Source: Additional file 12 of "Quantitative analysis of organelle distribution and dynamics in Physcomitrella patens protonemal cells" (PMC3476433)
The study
The authors use fluorescent protein fusions and chlorophyll autofluorescence to locate, count and track chloroplasts, peroxisomes, Golgi dictyosomes and mitochondria in living protonemal filaments of the moss Physcomitrella patens, whose cells expand by tip growth.

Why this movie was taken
It is part of the description of organelle motility at the tip of growing caulonemal cells, with no drug treatment. The stable line expresses CFP-SKL, cyan fluorescent protein carrying a peroxisome targeting signal, so cyan marks peroxisomes (inferred from the colour and file order). The cell outline is not labelled. Single panel; each frame is a maximal projection of 17 confocal slices 1 µm apart, every 5 s, with the printed clock running from 0 to 255 s. Scale bar 5 µm.

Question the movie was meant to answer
How are peroxisomes arranged near the tip of a caulonemal cell, and how, if at all, do they move or change over a few minutes?

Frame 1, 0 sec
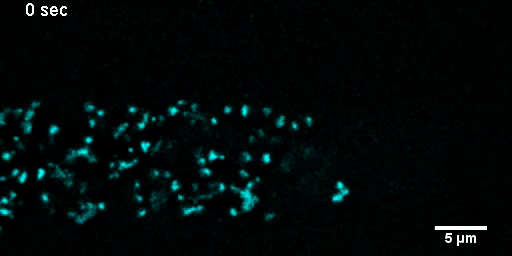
The tip cell of a moss caulonemal filament elongates by adding wall and membrane at its apex, so its organelles must be arranged, and rearranged, in the cytoplasm behind. Peroxisomes are single-membrane compartments for oxidative metabolism, including hydrogen peroxide breakdown and, in green cells, photorespiration. Their import machinery recognises the SKL signal, so CFP-SKL accumulates in the matrix and marks each organelle. In flowering plants, peroxisomes travel mainly along actin using myosins; in moss, microtubules may also contribute. This untreated cell will show whether its peroxisomes stream, creep or stay put, and whether their arrangement near the tip holds.

At time zero the peroxisomes fill the subapical cytoplasm across a band about 11 µm wide, then thin out toward the apex, where one small group lies ahead of the rest. A very faint dome-shaped glow beyond that group, probably residual CFP or autofluorescence, suggests the tip lies about 9 µm farther on, so the peroxisomes leave a long apical zone empty. Caulonemata of this moss have a defined clear zone at the apex (PMC2684639), probably occupied by secretory vesicles. Most peroxisomes are separate bodies somewhat under 1 µm across; others look elongated or clumped. Those could be tubules or true clusters, but the projection also merges peroxisomes at different depths. The dark gaps between them probably hold chloroplasts or vacuole. One frame cannot reveal motility.

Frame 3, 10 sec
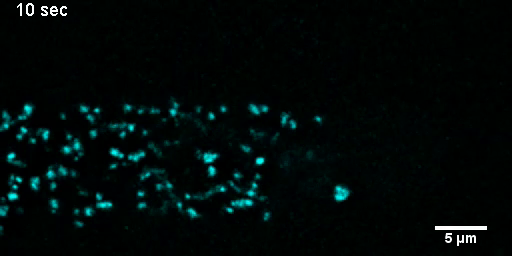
The peroxisomes are creeping and jostling locally, without streaming along the cell. Those that can be followed hardly shift in the first 5 s and then make short steps: by 10 s the leading one on one flank has advanced about 1 µm toward the apex, while a bright one nearer the midline has slipped back about 0.7 µm, speeds of 0.15–0.2 µm/s. In flowering plants, peroxisomes average about 1 µm/s (PMC4591342). Slow travel, pauses and tethering to actin, microtubules or neighbouring organelles could each explain the difference, though 5 s sampling could miss brief fast runs.

Groupings change faster than the overall arrangement. The large clump at the front of the band loosens into a chain of bodies, and clumps farther back also resolve into separate spots, so several were probably clusters or overlaps in depth rather than single large organelles. Movement during stack acquisition may also stretch some shapes. The isolated apical group rearranges from a bent shape to a compact one yet keeps its position, so its members are moving around one another, perhaps held by a shared anchor.

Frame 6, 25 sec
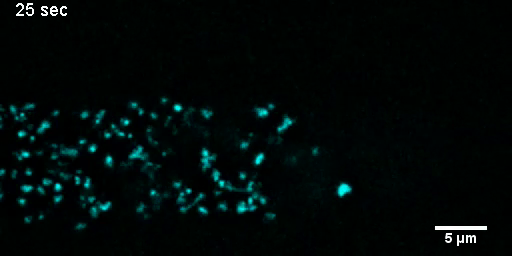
The peroxisomes keep shuffling back and forth without net transport, and the farther-back part of the band now rearranges more than its front. The bodies there separate and regroup within 5 s; one clump near the flank stretches into a streak about 2 µm long at 20 s, then breaks into separate spots. Near the front, the bright midline peroxisome and the isolated apical group each stay within about 0.5 µm. Such mixed behaviour fits brief, independent pulls by motors, with some organelles tethered.

The leading flank peroxisome reverses, slipping back about 0.7 µm and then vanishing from its place between 20 and 25 s. It may have joined the pair behind it, which now looks longer, or left the imaged depth.

Thin threads link bright bodies near the front at 20 and 25 s. They could be tubular extensions, rows of peroxisomes on a shared filament, or trails left by movement during the stack. Tip growth over 15 s, typically about 0.1 µm in caulonemata, would be too small to see here.

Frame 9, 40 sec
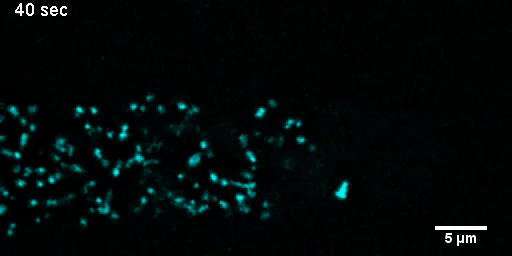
The peroxisomes still exchange neighbours without streaming, and the band and its sparse apical zone hold their places. On the leading flank, the elongated pair persists to 30 s, then gives way to separate bodies by 35 s, one lying nearly 2 µm toward the apex. If it came from the pair, it moved at about 0.35 µm/s, a short pull faster than the usual creep, though it could also have risen from another depth. The bright midline peroxisome slips back nearly 1 µm, and the group behind it separates into two.

Farther back, a faint extension about 2 µm long projects from a flank cluster at 30, 35 and 40 s. A motion trail should not last this long, so this is more likely a tubule or a row of peroxisomes along a filament. The front thread also recurs near its old place, now more beaded, which likewise weakens the trail explanation. The apical group keeps changing shape within about 0.5 µm, consistent with tethering.

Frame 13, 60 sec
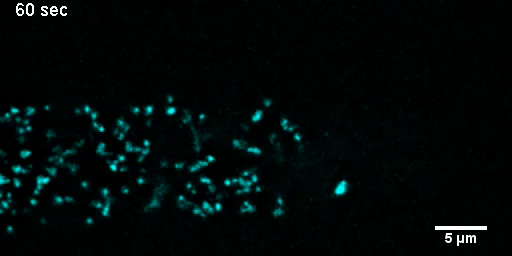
The peroxisomes continue to move independently, and their neighbours change much faster than the band as a whole. On the flank nearer the apical group, the front pair stays almost still until 50 s, then creeps about 1 µm apexward by 60 s. The bright body on the opposite flank slips back about 0.5 µm, so bulk flow or tip growth cannot explain both movements.

The farther-back flank extension swings and becomes beaded, then shortens into a stout rod by 60 s, while its base stays within about 1 µm. Its persistence favours an anchored tubule or row of peroxisomes over a motion trail. Along the opposite flank, a second faint thread up to about 3 µm long is drawn out by 55 s and remains at 60 s. It is probably not new: a similar thread lay on nearly the same path at 15–20 s, so either one dim structure persists there or peroxisomes reuse one track.

At 55 s, peroxisomes farther back outline a dark space 2–3 µm across, then partly disperse. They may be bordering a chloroplast, or the ring may be a chance overlap in depth. The apical group turns progressively until 55 s, then compacts in place, consistent with pivoting on a tether.

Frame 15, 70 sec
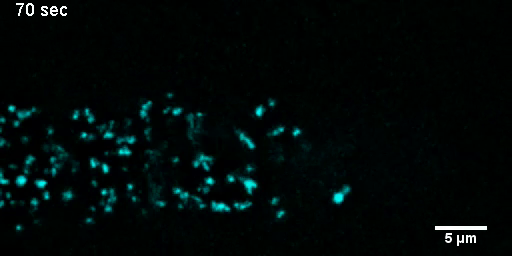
The peroxisomes still jostle independently, with no streaming. On the flank opposite the apical group, the bright body that had slipped back now moves about 0.5 µm, mostly outward toward the cell edge, returning close to its earlier place. Such a reversal fits brief pulls or recoil on a tether more than steady travel. Near the midline, two spots that were separate until 65 s appear by 70 s as a continuous oblique rod just over 2 µm long. They probably lined up along one filament or merged in projection; fusion cannot be inferred.

The apical group opens within 5 s: its bright part shifts about 0.8 µm toward the adjacent flank and stays there, while a dimmer lobe remains near the old site, suggesting a looser tether than before.

The stout flank rod opens into an L at 65 s and breaks into separate spots by 70 s, weakening my reading of it as a single anchored tubule; a row of peroxisomes explains it better. Farther forward on the same flank, dim signal spreads into a faint, broad patch, perhaps peroxisomes jittering during the stack. The second thread persists but looks doubled. Near the front, peroxisomes again border a dark space at 65 s, probably around a chloroplast.

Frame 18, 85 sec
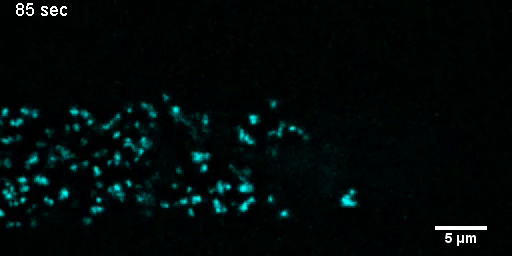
The peroxisomes keep shuttling locally without streaming, and even close neighbours move independently. On the flank opposite the apical group, the bright body reverses again, slipping about 1 µm backward and inward, while the small one beside it barely moves. Selective motor pulls or differences in tethering fit this better than shared cytoplasmic flow.

The oblique midline rod shortens at 75 s, separates into two bodies at 80 s and draws together again by 85 s. That supports alignment or overlap over fusion. Ahead of it, two bodies become a beaded arc about 3 µm long that persists to 85 s, perhaps a row along one filament or a tubule.

The apical group's bright part advances about 0.6–0.7 µm apexward by 80 s, then stays there, rejoining its dimmer lobe in a compact cluster. This pause suggests a short pull and renewed anchoring; tip growth at the usual rate would add less than 0.1 µm in that time. Farther back, two round bright bodies elongate almost in place by 75 s, so shape changes need not involve travel.

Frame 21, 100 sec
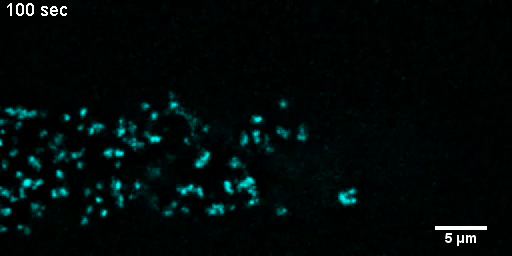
The peroxisomes keep making short, independent moves without streaming, and individual organelles alternate between travel and rest. On the flank opposite the apical group, the bright body that last slipped back now stays within about 0.5 µm, while its small neighbour at the cell edge, nearly still before, advances about 1 µm apexward by 95 s, then pauses. This switch favours intermittent motor engagement over permanently tethered and mobile classes.

The front beaded arc splits into separate bodies by 90 s, so it was probably a row rather than a tubule. Farther back, another row about 3 µm long appears at 95 s and breaks up by 100 s. The pair that drew together by 85 s separates again, while a midline cluster behind it forms an oblique rod by 95 s and then shortens, again consistent with alignment or overlap.

A smooth, unbeaded thread 2–3 µm long arches from the front cluster nearer the apical group at 85–95 s and is still partly visible at 100 s, so a tubule is possible there. Another faint thread persists on the opposite flank and by 100 s curves around a dark space, perhaps draped over a chloroplast. The apical group widens, compacts and opens into a C shape almost in place, so its members shift while the group remains anchored.

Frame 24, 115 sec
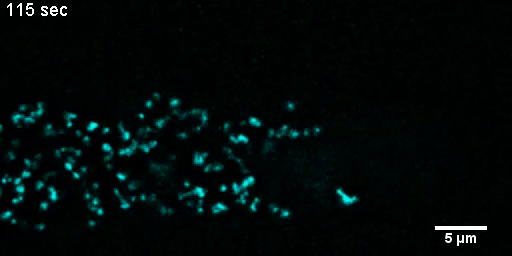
The peroxisomes continue their short, independent moves without streaming, but on the flank opposite the apical group several now line up and extend toward the apex. Their leading member stays put until 105 s, then advances roughly 1.4 µm over 10 s, with the faster part after 110 s. By 115 s, separate bodies form a row just over 4 µm long, nearly parallel to the cell axis. At the cell edge beside them, the small body that paused at 100 s advances another 1 µm by 110 s, then slips back about 0.4 µm, so its net travel is now clearly apexward. The apical group only rearranges in place, so tip growth cannot explain these advances. A shared actin or microtubule track is probable, but neither is labelled.

The apical group changes from a C to an oblique rod about 2 µm long by 110 s and holds that form, still apparently anchored. The smooth thread at the front cluster nearer the apical group straightens from 105 to 115 s; having lasted about 30 s, it fits a tubule or a stable, dimly occupied track better than a passing row.

Farther back, bodies join into chains 3–4 µm long at 110 s, which break or shorten by 115 s, again favouring transient alignment over fusion.

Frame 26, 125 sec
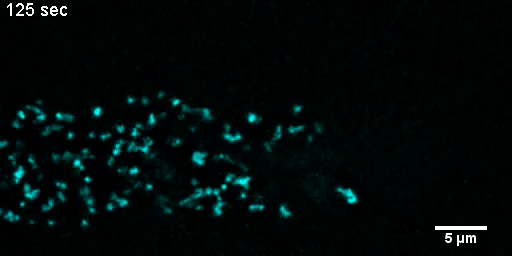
The peroxisomes' alignment toward the apex on the flank opposite the apical group proves short-lived. The row bends into an arc at 120 s and splits by 125 s into an oblique rear segment, a short rod and dim bodies ahead. Its leading member stops advancing and fades almost in place, probably leaving the best-imaged depth. The peroxisomes may have shared a track only briefly. At the cell edge, the small body advances another 0.8 µm by 120 s and then rests, about 2.4 µm ahead of its place at 85 s, so repeated moves and pauses can add up to net transport.

A bright midline peroxisome barely moves while those around it regroup, so local anchoring is probable. Toward the apical group's own flank, other peroxisomes assemble into a beaded chain about 4 µm long by 125 s. Farther back, a bright body probably shifts over 1 µm toward the flank after 120 s, showing that pulls need not follow the cell axis.

The curved thread on the flank opposite the apical group forms a smooth arch about 5 µm long at 115–120 s, then shortens to under 3 µm, so a tubule or a sliding row remains possible. The apical group pivots and reshapes within about 0.5 µm, still apparently tethered.

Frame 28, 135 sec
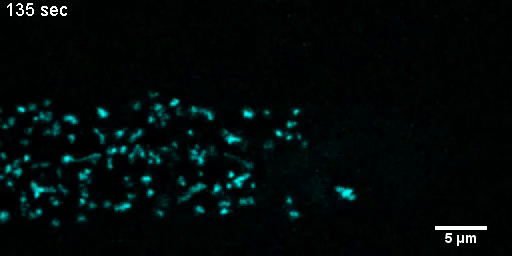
The peroxisomes still move by short, independent pulls, and two threads now give firmer evidence for tubular extensions. In the farther-back midline, a bright body stays still until 130 s, when a faint thread reaches about 3.5 µm from it toward the apex. By 135 s the body has slipped back about 1 µm, and the thread's far end has retreated by a similar distance, as if attached. Tubules called peroxules extend from peroxisomes in flowering plants (PMC4740372), but a row sharing one track could also move this way. Nearer the front, a second smooth thread nearly 3 µm long holds its place throughout. It continues the one beside the front cluster that has been visible since about 85 s, which is long for a chance row.

The front midline body I called a single anchored peroxisome breaks into several spots by 135 s, so it was probably a cluster. The aligned row on the flank opposite the apical group also disperses.

Farther back, peroxisomes border a dark space about 4 µm across, probably a chloroplast. The apical group stretches into a rod at 130 s, then compacts in place, still apparently tethered.

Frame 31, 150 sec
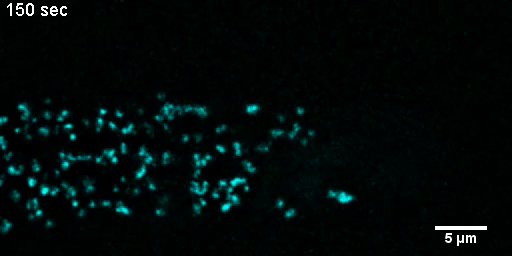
The peroxisomes keep making short, independent moves without streaming, and my tubule reading in the farther-back midline now looks weaker. The bright body stays within about 0.5 µm, but its attached thread has separated and become beaded by 140 s. It meets the body again at 145 s and lies beside it by 150 s. A row of small peroxisomes on a shared track, rather than a peroxule, is now more likely. The front thread stays smooth to 145 s, about a minute after it was first clear, and gives way to spots only by 150 s; a tubule that beads or retracts remains the better guess there. A branched shape farther back breaks into separate bodies.

On the flank opposite the apical group, the curved thread brightens where it lies and becomes a beaded row along the cell axis, about 4 µm long by 150 s. Just behind the apical group, a small body slips back nearly 1 µm after 140 s, while its neighbour moves less.

The apical group extends a rearward tail of about 1 µm, making the whole group nearly 3 µm long by 145 s, yet its bright part stays within about 0.5 µm, consistent with partial tethering.

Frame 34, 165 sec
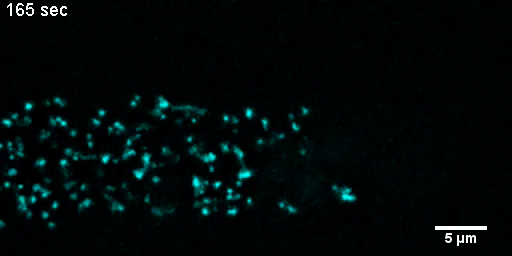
The peroxisomes still move by brief, independent pulls, and on the flank opposite the apical group an aligned path now outlasts its members' arrangement. The beaded row bows at 155 s, fragments at 160 s, and becomes by 165 s a faint thread about 4 µm long in nearly the same place, with the bright bodies gathered at its rear. A stable cytoskeletal track or a tubule from the rear cluster could explain this, and neither is labelled. Just ahead, a small body advances almost 1 µm between 155 and 160 s, then rests.

Near the front midline, another bright body stays put until 155 s, shifts about 0.8 µm apexward by 160 s, then nearly stops. Behind it, two bodies stay linked as an oblique rod about 2 µm long, gaining a crossbar only at 160 s, probably a passing alignment.

The apical group's tail shortens and swings toward the opposite flank while its bright part stays within about 0.5 µm, again consistent with tethering.

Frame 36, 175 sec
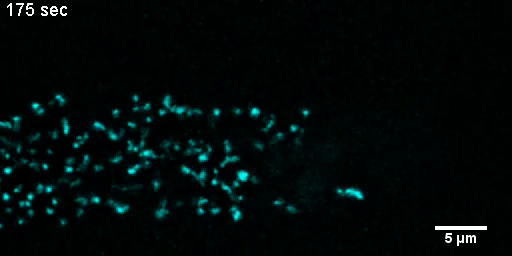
The peroxisomes still move in short, independent pulls, and some now occupy the path of the faint thread on the flank opposite the apical group. Bright bodies that had gathered at its rear shift along it by 170 s, and by 175 s beads lie where the thread was, the brightest having moved about 1.5 µm apexward. This favours a row travelling on a shared track over a tubule, though the track is unlabelled.

From the same cluster, peroxisomes form an oblique chain about 5 µm long toward the midline at 170 s. Beside it, the midline rod lengthens in parallel, but by 175 s both have broken into separate bodies, again favouring transient alignment over fusion.

The bright front midline body stays within about 0.5 µm. The apical group stretches into a rod nearly 3 µm long: its front advances about 0.8 µm by 170 s, then pauses, while its rear barely moves. That fits a pull against a tether better than movement of the whole group with tip growth.

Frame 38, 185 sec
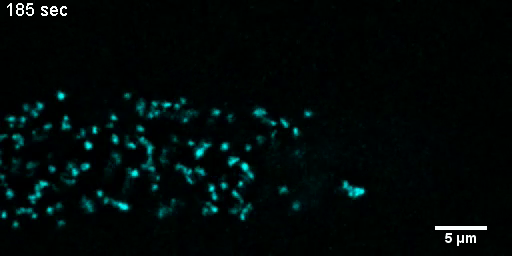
The peroxisomes still move by short, independent pulls, and those across the cell now look as common as those along it. Just behind the apical group, a small body shifts about 1.5 µm toward the midline by 180 s, if it is the same one, then stays put to 185 s. Its neighbour moves only about 0.5 µm. That pull, roughly 0.3 µm/s, is among the faster ones here.

Farther back, peroxisomes form a curved chain lying across the cell axis, about 3–4 µm long at 180 s and still there, reshaped, at 185 s. They may share a transverse filament or border a chloroplast. On the flank opposite the apical group, the row scatters into separate bodies by 180 s, so any shared track there holds them only briefly.

The bright front midline body gives way to an oblique rod by 185 s, so it was probably a cluster. The apical group shortens to about 2 µm as its rear draws in and its front stays nearly still, consistent with a flexible tether.

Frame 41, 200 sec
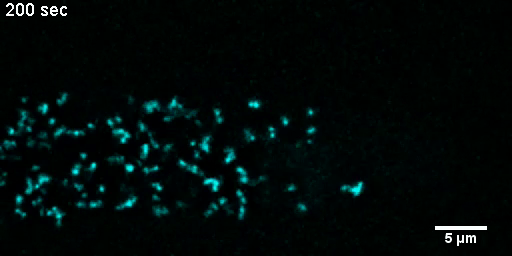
The peroxisomes still move in short, independent pulls, and the chain across the cell axis proves transient, splitting into rods and spots by 190 s. A cluster near the midline instead extends into an oblique row about 4 µm long by 195 s, connecting with bright bodies ahead and still there, reshaped, at 200 s. A shared filament is probable; the row has not lasted long enough to suggest fusion.

On the flank opposite the apical group, a bright body shifts about 0.8 µm by 190 s, backward and toward the cell edge, then moves only slightly. Ahead of it, another advances about 1.5 µm, slowing as it draws level with a leading peroxisome. That leader is not at rest: it slips back about 0.6 µm by 190 s and regains about 0.8 µm by 200 s. Neighbours moving oppositely within 5 s again point to separate pulls, and the slowing could reflect motor release or local tethering.

The small body behind the apical group advances about 1 µm by 195 s, then slips slightly back, so its earlier pause was only temporary. The apical group pivots and reshapes almost in place, still apparently tethered, while the apical zone ahead stays free of peroxisomes.

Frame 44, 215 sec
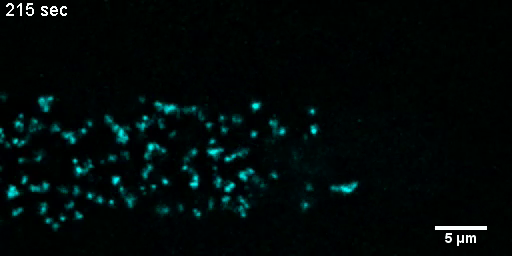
The peroxisomes still make short, independent moves without streaming, and neighbours even travel in opposite directions. The small body behind the apical group advances about 1.6 µm over 15 s, while the one beside it stays within 0.5 µm and the apical group stretches rearward by about 1 µm. The group's front also slips back nearly 0.5 µm, consistent with a backward pull against a flexible tether; tip growth cannot explain it.

The oblique midline row breaks up by 205 s, so it was probably a passing alignment. By 210 s, peroxisomes farther back form two chains, about 3–4 µm long, across the cell axis on either side of a dark space. They may border a chloroplast or share transverse filaments; by 215 s both kink and partly separate.

On the flank opposite the apical group, the leading pair barely moves. Farther back, a faint thread nearly 3 µm long persists beside a bright body, so a tubule or dim row remains possible.

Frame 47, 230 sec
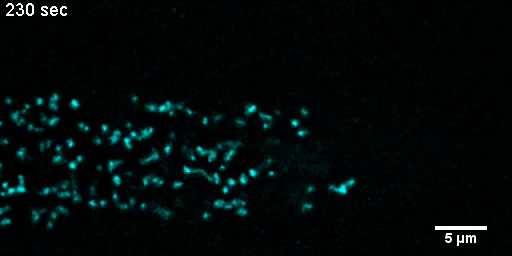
The peroxisomes still make short, independent moves without streaming, but near the front midline many briefly line up along the cell axis. A curved thread forms there by 220 s. By 225 s it and the bodies ahead make an almost continuous row about 8 µm long, the longest alignment so far, with a shorter row parallel beside it. By 230 s the front half has broken into beads, while the rear half remains a wavy thread about 3 µm long with bright ends. Shared longitudinal filaments probably explain the alignment; the rear part could be a tubule or a close-packed row.

On the flank opposite the apical group, the leading pair creeps back about 0.8 µm, and one member resolves into two bodies by 230 s. The small bodies behind the apical group now rest, and that group reshapes almost in place, so the pair's retreat is not whole-cell drift. Farther back, clusters disperse around a bright body that stays within about 0.5 µm, consistent with selective tethering.

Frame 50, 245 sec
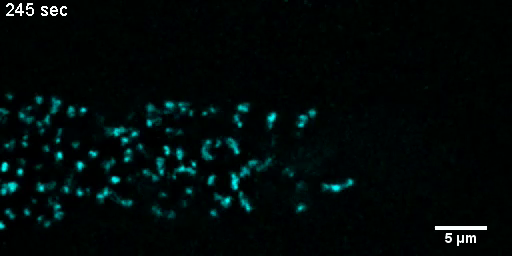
The peroxisomes still make short, independent moves without streaming, but the two flanks near the apex now move in opposite directions. On the flank opposite the apical group, the leading body advances about 0.8 µm in 15 s, recovering the pair's last retreat. The two small bodies behind the apical group instead slip back about 0.6–1 µm by 240 s, then show little further axial movement. The apical group joins this retreat after 235 s: its bright part slips back nearly 1 µm by 245 s and its rear extends by a similar amount, while its front gives up about 0.5 µm. Whole-cell drift and tip growth cannot explain both flanks, but a shared track, local cytoplasmic flow or recoil on a flexible tether could have moved this side together.

Near the front midline, the wavy thread thickens at 235 s and has broken up by 240 s, so a close-packed row is more likely than a tubule. Just ahead, a faint oblique thread at 235 s becomes a brighter, beaded row about 4 µm long that lasts to 245 s. Peroxisomes probably gathered along one filament there. Beside it, an arch opens into a C and a rod, another brief grouping.

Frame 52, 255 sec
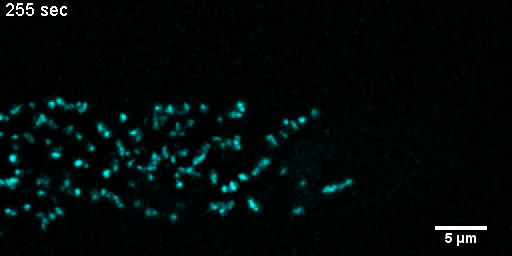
The peroxisomes end the movie as they began, making short, independent moves without streaming, yet near the front many are now gathered into rows. On the flank opposite the apical group, the leading body advances only about 0.3 µm by 250 s and then rests. That small edge body can be followed in nearly every frame, and it has worked about 4.4 µm apexward since time zero. A body behind it probably shifts more than 1 µm inward, so that by 255 s separate peroxisomes form an oblique row about 5 µm long. The front midline row dims and fragments at 250 s, then returns as a brighter, beaded row 3–4 µm long, nearly parallel to the first. Parallel filaments, which are unlabelled, could guide both rows, and beads re-forming along nearly the same path favour a shared track over a tubule. Farther back, the C and rod rejoin as an arch at 250 s and partly separate again by 255 s, another passing alignment.

The apical group straightens into a rod about 3 µm long while slipping back a further 0.5 µm by 250 s, then recovers about half of that. The two small bodies behind it shift back and forth by about 0.3–0.7 µm. Over 255 s, neighbours have exchanged constantly while the subapical band and empty apical zone persisted. Brief pulls and local anchoring probably reshuffle most peroxisomes, and a few creep forward at the flanks without entering the apex.

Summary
The caulonemal tip cell keeps its peroxisomes, marked by matrix CFP-SKL, in a subapical band about 11 µm wide, with one isolated group ahead and an empty apical zone beyond. A faint dome-shaped glow suggests that this zone is about 9 µm long. Within the band peroxisomes move by short, independent pulls and pauses, and streaming never appears. Steps are usually under 1 µm per 5 s, and the fastest followed reach about 0.3–0.35 µm/s. Motors on actin or microtubules are the probable source, though neither is labelled. Most moves reverse, but at the front some add up: the small edge body opposite the apical group creeps about 4.4 µm apexward, over half of it from 85 to 125 s, and the pair behind the apical group advances about 2–3 µm. Bodies repeatedly form rods, arcs and rows (70, 115, 150 and 170 s), including one about 8 µm long at 225 s. Most break up within 5–15 s, favouring alignment or overlap over fusion. Two threads last longer, one at the front for about a minute (85–145 s) and one along the flank through much of the movie, so tubules or stable tracks remain possible. Neighbours moving in opposite directions (60, 190, 215 and 240–245 s) argue against whole-cell drift. The apical group wanders forward by about 1.4 µm by 200 s, then recoils about 2 µm by 250 s. The band and empty zone persist, while local order is continually rebuilt.

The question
The movie answers the question partly. It shows the arrangement clearly: a dense subapical band, an empty apical zone and one isolated forward group, all recognisable at 0, 70, 135, 185 and 255 s. It also shows clearly that peroxisomes jostle, reverse, cluster and align without streaming (10–25, 60, 125 and 215–230 s), and that a few at the front flanks creep forward on balance. It does not establish the tracks, motors or tethers, nor exact speeds, because 5 s sampling misses brief runs and the projection hides movement in depth. It cannot reliably separate tubules from rows or fusion from overlap. With only a faint glow for the outline, the tip is placed roughly, and its growth can only be judged as about 1 µm or less over the movie.

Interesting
1. The apical peroxisome group stays together and stretches, pivots and recoils (175–185, 215 and 235–250 s). A flexible tether to the cytoskeleton or another organelle could hold it. I am moderately sure of the confinement, less of the tether. Label actin, microtubules and ER, then depolymerise each filament type separately.

2. One flank path stays occupied while its contents change from smooth thread to beads to rows (115–175 and 200–220 s), so a lasting track or long tubule could lie there. I am moderately sure of this path. Elsewhere the arrangement after 100 s resembles the earlier one little more than chance, so repeated rows (245–255 s) may be coincidence. Fast two-colour imaging with each filament would test this.

3. Front peroxisomes on both flanks move apexward over the movie (about 4.4 µm for the edge body, 2–3 µm for the pair opposite), while the apical group ends slightly behind its start. Since the tip seems to advance only about 1 µm or less, this is probably slow forward transport rather than simply keeping pace with growth. I am moderately confident of the edge body, less of the pair because identities may have switched. Photoconvert single peroxisomes and track them longer with a plasma membrane marker.

